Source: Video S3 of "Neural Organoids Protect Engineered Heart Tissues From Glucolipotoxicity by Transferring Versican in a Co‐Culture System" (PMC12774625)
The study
The authors culture engineered heart tissues and neural organoids, alone or together, in medium with normal or raised glucose and fatty acid, and test how the culture conditions affect the heart cells. They also use neonatal rat cardiomyocytes in monolayer culture for calcium imaging.

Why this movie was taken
It is the HGHF (high glucose, high fatty acid; elsewhere in the paper 33 mM glucose plus 200 µM palmitic acid) condition in a set of three; the companion movies show normal glucose/normal fatty acid (NGNF) and HGHF plus recombinant versican protein. Cells are from 1-day-old Sprague-Dawley rats, loaded with the calcium dye Fluo-4 AM (shown in grey, brighter when cytosolic calcium rises). Single panel; a white arrow labelled "neonatal rat cardiomyocytes" points to the cell of interest. Widefield Leica THUNDER imager, ×20 objective, 37°C, acquired at 10 frames per second; the file repeats many frames, and no clock is printed. Treatment duration for this movie is not stated. Scale bar 25 µm.

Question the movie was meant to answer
What do calcium signals look like over time in cardiomyocytes under HGHF, in terms of size and rate?

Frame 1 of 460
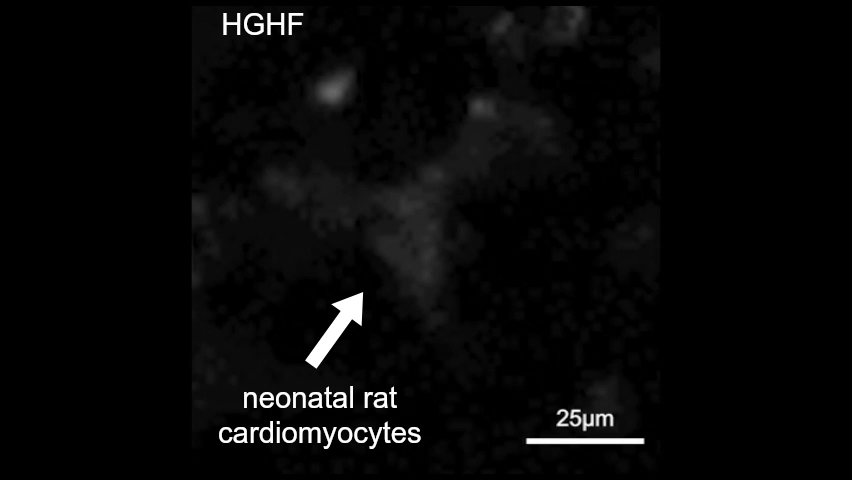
The arrowed neonatal rat cardiomyocyte is probably caught with cytosolic calcium raised, near the top of a transient: Fluo-4 in its body is about ten times the empty background, and both arms that reach toward neighbouring cells are also well filled. One frame cannot give the phase for certain, because Fluo-4 is not ratiometric and its brightness also depends on dye loading and cell thickness; the cell looks dark on this display mainly because the display range is wide.

In cardiomyocytes generally, an action potential opens L-type calcium channels, and the entering calcium triggers ryanodine receptors to release more from the sarcoplasmic reticulum. The rise drives contraction; SERCA and the sodium-calcium exchanger then clear it. T-tubules form only gradually during development [PMC8458775], so neonatal cells probably lean more on entry across the surface membrane; many beat spontaneously, coupled to neighbours by gap junctions.

The experiment asks how large and how frequent these transients are under high glucose and palmitate. In paced neonatal rat cardiomyocytes, 25 mM glucose with 300 µM palmitate lowered transient amplitude, slowed the rise and increased calcium sparks and oxidants [PMC7884338]; whether that happens here needs the later frames. One compact bright spot lies apart from the cell and another sits at the tip of the arm leading away from the arrow; they may be rounded, calcium-loaded cells or trapped dye.

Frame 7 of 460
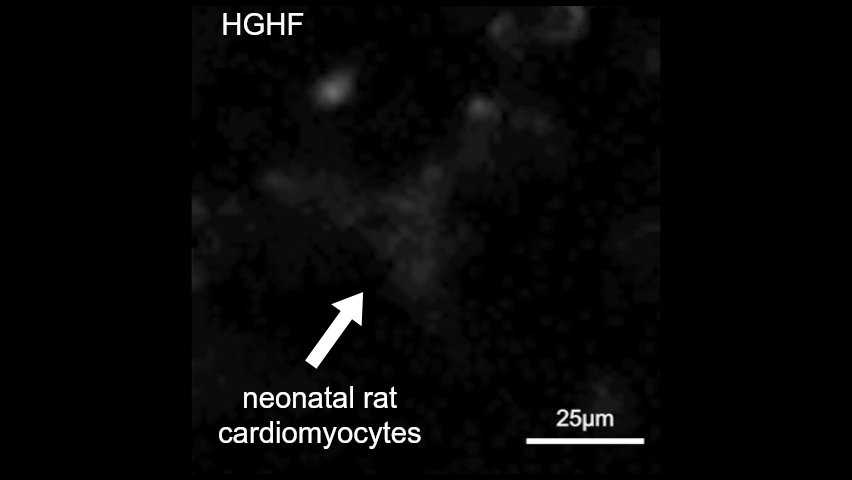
The arrowed cardiomyocyte is already clearing calcium from a transient that began before the movie. Fluo-4 in its body drops by about a fifth over two image changes, roughly 0.2 s, while the detached bright spot and the round cells near the edge hold within a few percent, which rules out bleaching or a loss of light. SERCA and the sodium-calcium exchanger are therefore probably removing calcium faster than it enters, and the opening frame caught raised calcium rather than rest.

The arm leading away from the arrow falls by about 15%, but the arm nearer the arrow by only about 6%. The second arm may belong to a region or a neighbouring cell that clears later. The detached spot behaves like trapped dye or a non-beating cell. So little time has passed that the absence of a new beat says nothing yet about rate under HGHF.

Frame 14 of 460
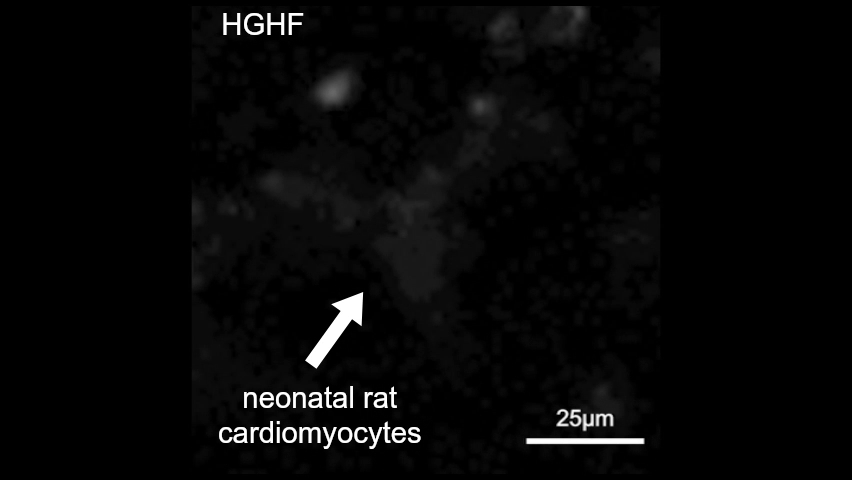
The arrowed cardiomyocyte continues its recovery, but more slowly. Fluo-4 in the body falls by about another 15% over two image changes, against about 20% over the two before, and both arms follow. Slowing as calcium drops is what removal by SERCA and the sodium-calcium exchanger should give, because both transport less when less calcium is available. The smoothing of the patchy texture across the body is as likely to be compression as calcium redistributing inside the cell.

The signal is still falling, so this is not yet a diastolic baseline for judging the size of a transient. The pattern is that of an ordinary beat ending and gives no sign yet of a cell slowed by HGHF. I see no local flashes or travelling waves of the kind that leaky ryanodine receptors can produce, although 10 frames per second would miss small, brief sparks.

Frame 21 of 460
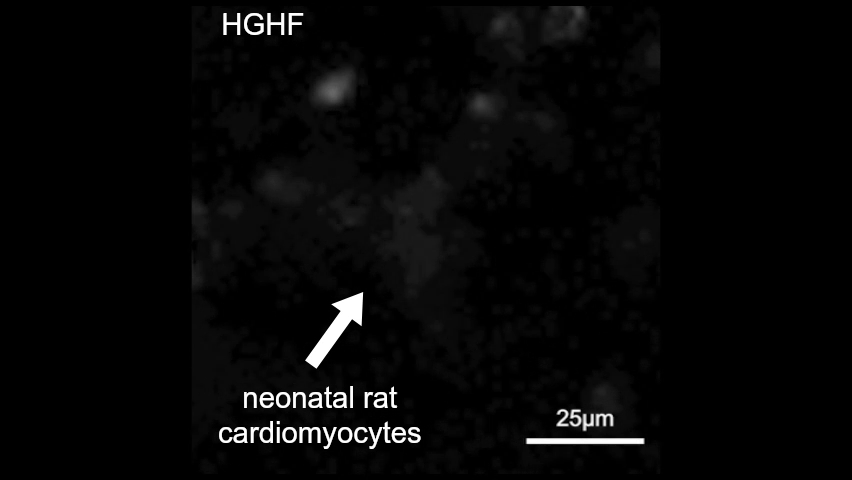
The arrowed cardiomyocyte finishes its recovery and comes close to diastolic calcium. Fluo-4 in the body falls by about another 14%, and the arm leading away from the arrow loses about 30% and sinks close to its surroundings. The detached bright spot and the round cells hold nearly steady, so bleaching is an unlikely cause.

The body therefore has a fast early fall followed by a slower tail, which fits SERCA and the sodium-calcium exchanger working against a shrinking load. The decline from the opening frame takes roughly 0.6 to 0.7 s at 10 images per second. Weakened SERCA would lengthen such a tail, but in the closest published comparison, high glucose with palmitate shrank neonatal rat transients and slowed their rise without a reported change in decay half-time [PMC7884338].

Very dim, flat cells beside the arrowed cell and at the far edge of the field also fade in parallel with it. They probably belong to the same beating sheet, whereas the round cells do not change.

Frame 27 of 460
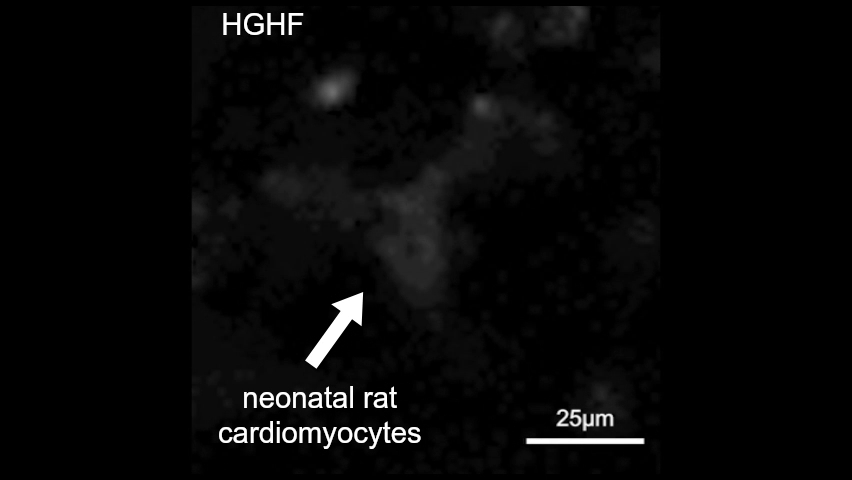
The arrowed cardiomyocyte fires a calcium transient, so it was quiet between beats rather than silenced by HGHF. Fluo-4 rises to about 80% above its floor within two acquired images, roughly 0.2 s, while the detached bright spot barely changes, so this is not a lamp or focus shift. L-type entry and ryanodine-receptor release are probably outpacing removal.

The body leads: it completes about 60% of its rise in the first image, the arm leading away from the arrow about a third, and the arm nearer the arrow only about 15%; both arms fill by the second. Each is compared with its own full rise, so a thinner arm or less dye cannot explain the order. An action potential should cross this distance within one image. The lag therefore suggests slower local release, or a coupled neighbour that fires slightly later, rather than uniform activation of one cell.

The dim, flat neighbouring cells also brighten with this beat, so it is shared across part of the sheet. The dimmest images just before the rise give a usable baseline.

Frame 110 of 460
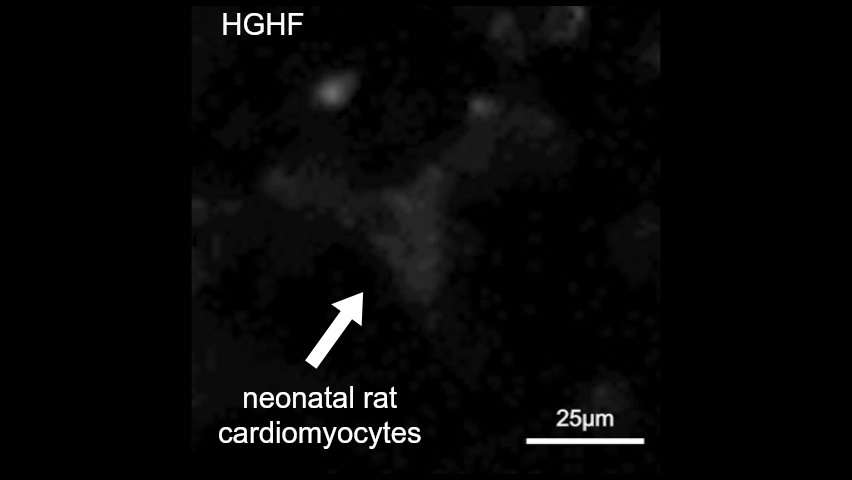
The arrowed cardiomyocyte is beating repeatedly and regularly under HGHF, each calcium transient rising fast and falling more slowly. Three new upstrokes come about 28 file frames apart, which is nine distinct images or about 0.9 s at 10 images per second. Fluo-4 climbs within one or two images, stays above half height for roughly 0.3 to 0.4 s, then sinks through a slower tail until the next beat. This fits entry plus ryanodine-receptor release briefly outrunning SERCA and the sodium-calcium exchanger.

The peaks reach about 75 to 80% above the floor each time and are nearly equal, with no rundown or rise in diastolic calcium. The signal is dark on the display, but as a fraction of its own baseline the transient is not small. Whether HGHF alters it requires the NGNF movie.

The arm nearer the arrow again brightens late and fades late, so it may handle calcium more slowly or be a coupled neighbour. Dim, flat cells beside the arrowed cell and at the far edge of the field flicker in the same rhythm, while the round cells do not, which suggests that electrical coupling carries the beat beyond this one cell.

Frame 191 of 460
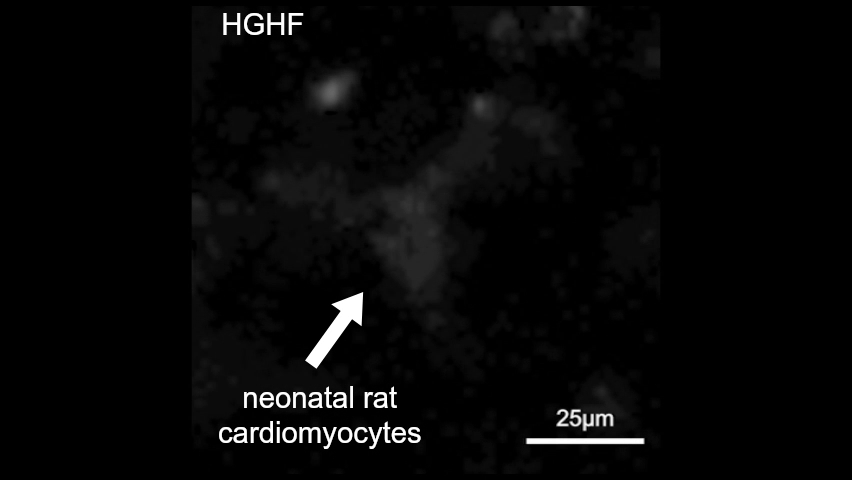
The arrowed cardiomyocyte keeps beating under HGHF in much the same state as before, with three more upstrokes 24 to 29 file frames apart, which is about 0.9 s each. Fluo-4 falls through about six image changes, then returns over one or two, so the falling phase, when removal by SERCA and the sodium-calcium exchanger dominates, takes most of the cycle. The spread in intervals is about one image either way, so it does not show that the pacemaker wavers.

Peaks are about 5% lower than in the first beats. The low phase does not rise, so there is no diastolic calcium build-up, and non-beating round cells are dimming as well, so slow bleaching explains the change better than rundown.

The arm nearer the arrow again lags, still faint when the body is bright and lingering as the body fades. Recurrence makes compression a weaker explanation and favours locally slower calcium handling or a coupled neighbour. Regularity alone does not show normal function: NGNF must supply the comparison.

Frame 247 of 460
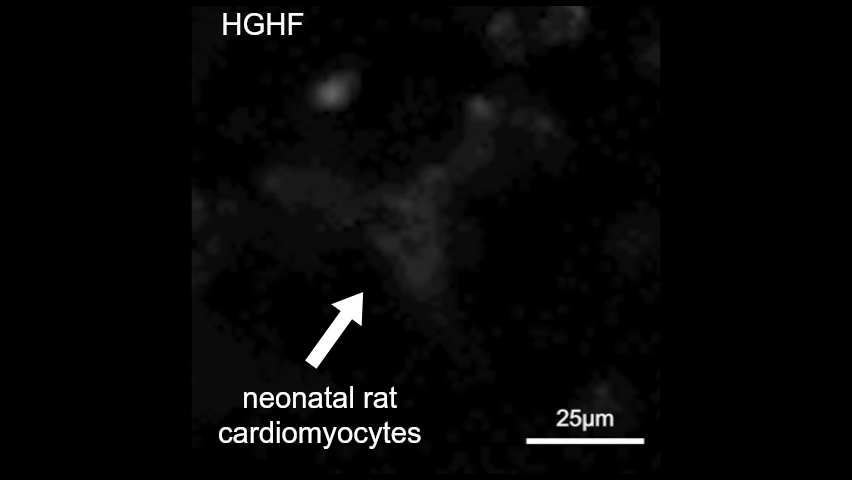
The arrowed cardiomyocyte holds its rhythm and transient size under HGHF. Its Fluo-4 signal sinks over about six image changes, reaches its floor only for the last one or two, then jumps back across most of the body in a single step. Most of the drop comes in the first three or four changes and the rest is a slow tail, so calcium is still edging down when the next action potential probably reopens entry and release. The floor does not climb from beat to beat, so no calcium build-up is evident.

This upstroke comes about 54 file frames after the last, two beats of about 27, and matches a steady count from frame 27. At 10 distinct images per second, that is about 0.9 s per beat. I see no skipped beats or extra releases in either cycle.

The arm nearer the arrow again fills late, finishing about one image after the body's first jump, so the lag is reproducible, though its cause remains open. Stable peaks argue against rundown, but not against a transient already changed relative to NGNF.

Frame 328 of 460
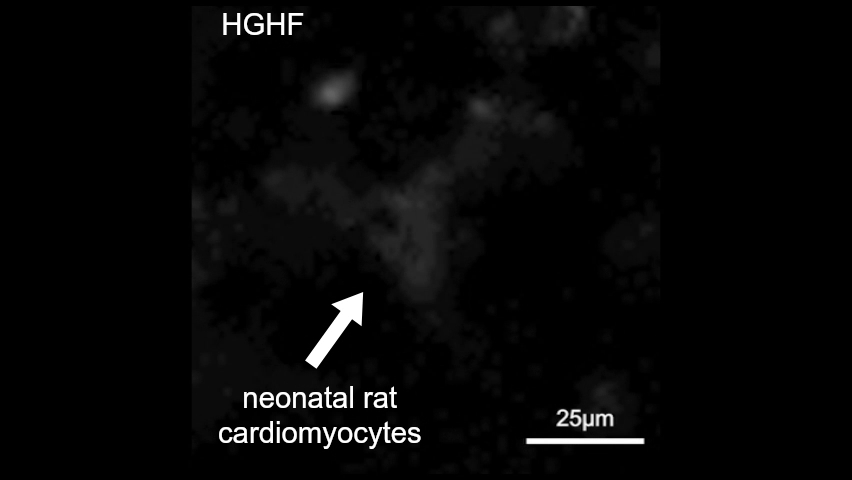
The arrowed cardiomyocyte keeps the same rhythm under HGHF, and consecutive transients are equal in peak within about 2%. Fluo-4 peaks in the body and arms, fades over about six image changes, then recovers most of its brightness in one or two steps to a peak much like the one before. Alternating large and small beats, a sign that stores are not reloading fully in time, are therefore not evident here. The cell is probably in steady state, with SERCA refilling the store and the sodium-calcium exchanger extruding about as much calcium as each beat admits.

The latest beat spans about 27 file frames, and the 81 since frame 247 fit three such beats, so the interval of about 0.9 s is not drifting. The arm nearer the arrow is still patchy when the body is bright, and fills about one image later.

The low phase remains faint, with no clear diastolic build-up. Whether HGHF has changed this steady amplitude or rate still depends on NGNF.

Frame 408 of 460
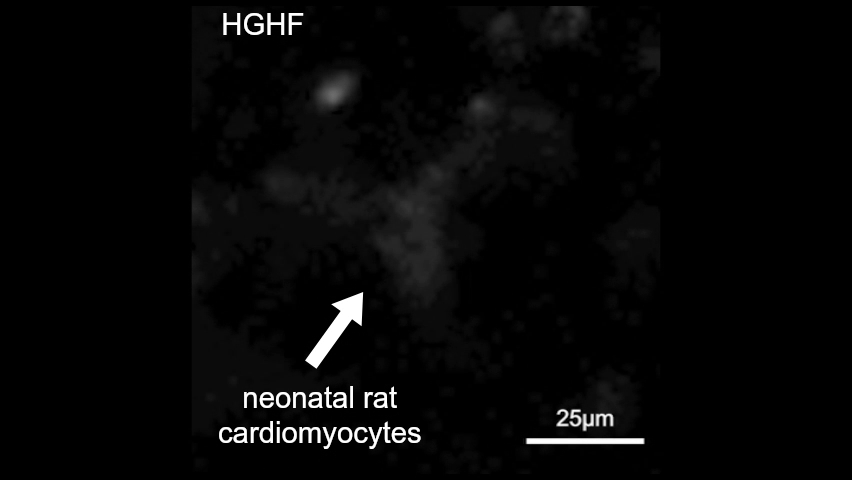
The arrowed cardiomyocyte is still in steady spontaneous beating under HGHF. Fluo-4 goes from one peak to a similar one in about 27 file frames, close to 0.9 s, and this upstroke falls 14 such beats after the one around frame 27. A missed or extra beat would have shifted that count, so pacing is stable.

Most of the fall in the body is over within about four image changes, followed by a faint, slower tail of two or three images before the next rise. SERCA and the exchanger therefore probably do most of the clearing in the first half of the cycle, leaving a short diastole. This gives no clear sign of severely slowed uptake, though 10 images per second is too coarse for a good time constant.

The arm nearer the arrow fills late again, and a small patch within it stays visible through the low phase; this may be a dye-rich organelle or compression. Peaks are now about a tenth lower than at the start, but the floor and the non-beating round cells have dimmed by similar proportions. Bleaching therefore explains the drift better than shrinking transients, and the rise relative to baseline is almost unchanged. Whether HGHF alters amplitude or rate still rests on NGNF.

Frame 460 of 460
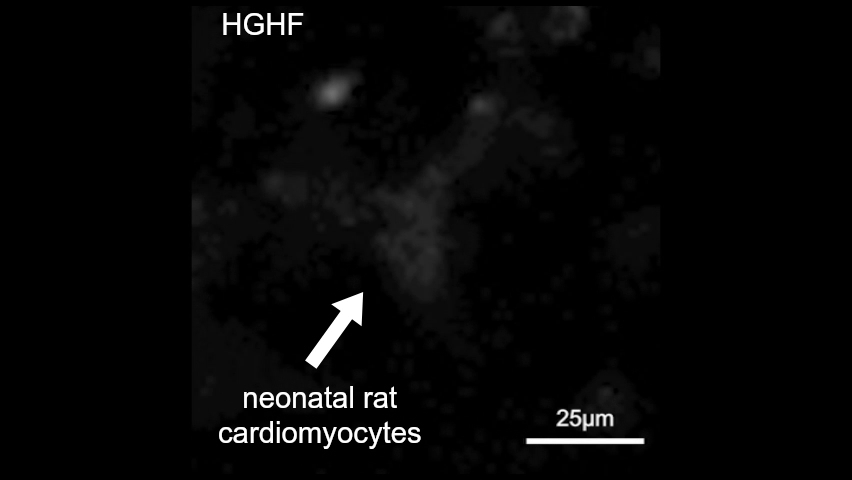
The arrowed cardiomyocyte ends the movie still beating steadily under HGHF. Its body stays near peak Fluo-4 for about two images, falls fast over the next three, fades slowly to its floor, then climbs in two images to a last upstroke that the movie cuts off near its top. The brief near-peak phase may reflect calcium entry and ryanodine-receptor release roughly balancing removal before SERCA and the exchanger dominate, though it could also be dye buffering or coarse sampling.

The two beats since the upstroke near frame 405 average about 27 file frames, making 16 intervals since the one around frame 27. With about nine distinct images per beat at 10 images per second, the rate is near 67 per minute. The arm nearer the arrow again lags, barely risen when the body has begun to brighten.

The cell therefore shows regular transients, each about three quarters above baseline, without skipped beats, diastolic build-up or rundown beyond the slow dimming shared with non-beating cells. Whether HGHF changed their size or rate, and whether versican alters either, requires the companion movies and traces from many cells.

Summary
Under HGHF, the arrowed cardiomyocyte beats spontaneously and regularly. In cardiomyocytes generally, L-type calcium entry triggers ryanodine-receptor release, then SERCA and the sodium-calcium exchanger lower calcium again. Frame 1 lies near the top of a transient, and Fluo-4 falls through about frame 21 as an ordinary recovery. Seventeen upstrokes follow, near frames 24, 52, 80, 106, 135, 159, 187, 215, 241, 270, 298, 325, 350, 378, 405, 433 and 458, about 27 file frames apart, with none missed or added. The 460 frames hold 150 distinct images, 15 s at 10 per second, so a beat takes about 0.89 s (67 per minute). Each transient rises within one or two images to about 75% above its floor, stays above half height for about 0.34 s, then falls fast and tails off. Peak and floor both dim by about 10%, as do non-beating cells (7–10%), so this is probably bleaching rather than rundown; diastolic calcium does not build up. Dim, flat neighbouring cells beat in the same rhythm.

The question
Calcium transients in this HGHF cell are rhythmic, equal in size and about 67 per minute. The companion movies, sampled the same way, show about 56 per minute under NGNF and 50 per minute with versican, so this cell is not slower than the control cell; it beats somewhat faster. In displayed brightness the HGHF transient is about half as large as in NGNF (roughly 13 against 28 grey levels; the versican cell is also near 28). Relative to each cell's own baseline, however, HGHF (about 75%) and NGNF (about 85%) are close, and the versican cell is larger (about 110%). Time above half height is 0.34 s in HGHF, 0.44 s in NGNF and 0.26 s with versican, so the HGHF transient is not prolonged. The low absolute signal could therefore reflect less dye or a thinner cell as much as less calcium. With one arrowed cell per condition and unknown loading, exposure and display scaling, the movies cannot establish that HGHF or versican caused any of these differences. In other work, paced neonatal rat cells in high glucose and palmitate did show smaller fractional transients, without a reported change in decay half-time [PMC7884338]. Background-corrected traces from many cells, at a fixed pacing rate, would decide it.

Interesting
1. The arm nearer the arrow rises about 0.05 s after the body and falls more than 0.1 s later, beat after beat. The delay holds when each region is scaled to its own rise, so dye or thickness does not explain it. It may be a gap-junction-coupled neighbour or have slower local calcium handling. I am fairly sure of the lag, but not its cause. Membrane labelling, line scans above 100 frames per second and a gap-junction blocker would separate these.

2. Dim, flat cells beside the arrowed cell and at the far edges of the field brighten with every beat, while the round cells and empty areas do not. The beat is probably shared by electrical coupling, so the pacemaker may lie outside the arrowed cell, and the measured rate may belong to the sheet rather than to this cell. I am confident of the synchrony. Wide-field mapping at high speed, and the same measure in isolated cells, would test where it starts.

3. The compact bright spots are not all alike. The detached one changes by about 1% with the beats and is probably a non-myocyte, a dying cell or trapped dye. The one at the tip of the arm brightens by about a tenth with each beat, probably because the beating arm lies under or around it. Propidium iodide, troponin staining and counts against NGNF would show what they are and whether HGHF promotes cell death.

